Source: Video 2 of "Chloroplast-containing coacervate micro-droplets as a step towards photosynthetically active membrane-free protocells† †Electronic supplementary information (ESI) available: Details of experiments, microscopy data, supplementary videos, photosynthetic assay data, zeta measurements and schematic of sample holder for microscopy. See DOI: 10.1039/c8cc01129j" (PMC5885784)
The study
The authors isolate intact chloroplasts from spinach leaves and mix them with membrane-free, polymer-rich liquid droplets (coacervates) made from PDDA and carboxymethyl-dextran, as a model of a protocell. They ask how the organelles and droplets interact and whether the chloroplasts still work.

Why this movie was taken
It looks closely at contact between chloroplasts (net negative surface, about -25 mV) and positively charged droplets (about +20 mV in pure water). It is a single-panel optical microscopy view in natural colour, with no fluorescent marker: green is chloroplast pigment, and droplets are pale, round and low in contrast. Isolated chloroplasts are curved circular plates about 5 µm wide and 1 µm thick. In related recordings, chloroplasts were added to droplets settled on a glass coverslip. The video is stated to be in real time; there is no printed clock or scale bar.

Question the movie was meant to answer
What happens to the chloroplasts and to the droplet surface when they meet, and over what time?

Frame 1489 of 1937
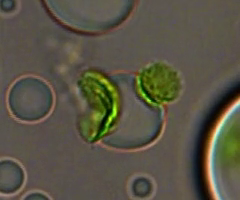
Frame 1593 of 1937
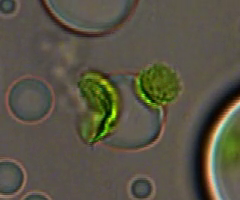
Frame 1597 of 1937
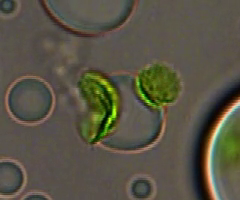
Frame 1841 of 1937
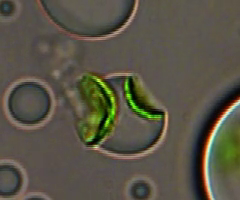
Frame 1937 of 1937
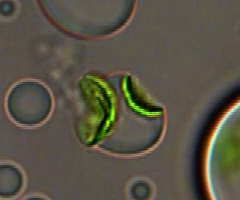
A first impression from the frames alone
Wetting restarts after a long arrest and turns the chloroplast edge-on. After roughly half a minute with almost no movement, the captured chloroplast turns from face-on (frame 1605) through an intermediate pose (frames 1660-1771) to nearly edge-on (frame 1826), and its inner edge sits deeper in the polymer liquid. The quick start and slow finish look like a contact line released from a pinning site and then creeping. Rough particles at other liquid interfaces stall in this way [PMC5467241]. For a protocell model, this means the pose soon after capture can be metastable and not the endpoint. The turn is seen; pinning is inferred. Gradual softening of the envelope, or polymer penetrating it, would be a more biological alternative.

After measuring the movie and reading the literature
Captured chloroplast stalls, then turns into the droplet
One chloroplast caught by a polymer droplet stayed almost still for about half a minute with only one edge embedded, then within a few seconds turned in steps until, in side view, the liquid lined its whole rounded face.

Pinning, the proposed cause, is untested: it needs labels, three-dimensional tracking and many events, and this footage offers one. What can be seen is the motion of 1 chloroplast.

A chloroplast is a shallow bowl, and an attractive droplet should end up lining its outside. Here that route is interrupted. The chloroplast snaps into a partly embedded, face-on pose between frames 745 and 749 and stays. From 1000 to 1650 its inner edge holds at 29.7-30.0 px, while its outer edge creeps about 1 px in all, partly perhaps from focus. The turn begins at 1655-1657, about 50 frames later than the first reader said. The start is not perfectly abrupt: over 1637-1653 the projected area already falls from 1738 to 1684 px at nearly steady focus.

The outer edge then moves 12.7 px per 30 frames, almost stops at 1705-1745, moves, stops at 1777-1801, and finishes near 1840. The inner edge keeps creeping during these hesitations, and focus changes overlap the later ones. At an inferred 30 fps, the wait is about 30 s and the turn about 6 s.

Contact grows in side view: the chord lengthens from 41.7 to 49.5 px, depth rises from 14.7 to 25.1 px, and the exposed part shrinks from 33.6 to 2.9 px (hand-picked ends). Neighbours are still to 0.1 px at onset, so flow is unlikely. However, refocusing at 1625-1637 ended just before onset; earlier refocusing was not followed by a turn.

I read this as a temporary partly wetted pose left when the contact line advanced to the plate's ends, at about even odds. Release from the coverslip and slow change of the envelope remain open. Relaxation fits do not help.

The wait and restart appear in 1 of 2 filmed captures. Video 1 captures within a few frames and is then still, but only 40 frames follow. Video 3, with negative droplets, never wets.

The paper reports the turn as slow conformal wetting with reorientation, citing this video, and Figure S8 shows a similar end pose. Figure S7 shows attached chloroplasts without a time course. It does not mention the wait, the restart or the steps. The nearest mechanism paper opened, PMC5467241, reports arrest by pinning, but its rough particles stay trapped. What is left as new is a kinetic detail in one chloroplast, of modest interest until repeated.

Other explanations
1. Release of the outer part of the plate from the coverslip or another unseen contact (about 20%). For: a face-on plate lies parallel to the glass. Against: the same chloroplast moved freely nearby before capture. Height is not measured, so not excluded.

2. Slow change of the envelope, or polymer penetration, raising wettability (about 15%). For: slow creep and a precursor before onset suit gradual change. Against: inner edge flat over 1000-1637. Untested without labels.

3. Disturbance by refocusing or flow (about 10%). For: refocusing at 1625-1637 ended about 20 frames before onset. Against: neighbours still to 0.1 px; earlier focus changes (937-996, about 1221, 1569-1597) and the stage jump at 1481 were not followed by a turn. A pure imaging artefact is unlikely, because the new pose persists at later focus settings.

4. Smooth, slow conformal wetting as the source words it (about 5%). For: creep of about 1 px. Against: the flat inner edge, then motion tens of times faster.

5. Rotation about an unchanged contact line. Against: chord up about 19%, depth up about 70%, within a side view and hand-picked ends.

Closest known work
PMC5885784 (source, opened): same event, described as slow conformal wetting with reorientation. Left as new: the near-arrest, the quick restart and the steps, in 1 chloroplast.

PMC5467241 (opened), the nearest mechanism paper: rough silica particles at oil-water interfaces are arrested in metastable positions by contact-line pinning. Same: arrested adsorption. Differs: hard spheres, oil-water, and they stay trapped (barriers of at least 10^3 kT), so it does not support a spontaneous restart. It cites Kaz 2012 and Wang 2016 for thermally activated contact-line motion over smaller defects; those were not found in the index and are leads only.

PMC9354246 (opened): coacervates and oppositely charged liposomes go from partial wetting to engulfment in seconds, one case taking up to 20 min. Same: partial-wetting intermediate and variable timing. Differs: a soft membrane wraps the droplet; no plate-like organelle turns.

Abstract only: PMC10203268, PMC8433588, PMC5509275, PMC10157885.

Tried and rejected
The first drift tracker lost the reference droplet at about frame 1580; later relative positions were discarded and a symmetry tracker used instead. The circle fit for wetted area did not follow the pinched droplet and was discarded. Inner-arc lengths in a check were unstable where the contour leaked into the left chloroplast (also depth at 1841), so they are not used. Exponential versus logarithmic relaxation was inconclusive: for the inner edge the logarithm wins for starts 1645-1653 and loses for 1656; for the outer edge it wins for 1645-1649 and loses for 1653-1656. The area loss over 1600-1653 was checked against focus: overall correlation only 0.15, and the fall continues at steady focus after 1637, so part of it is a real precursor. The outer edge correlates 0.52 with focus, so some of its creep may be focus.

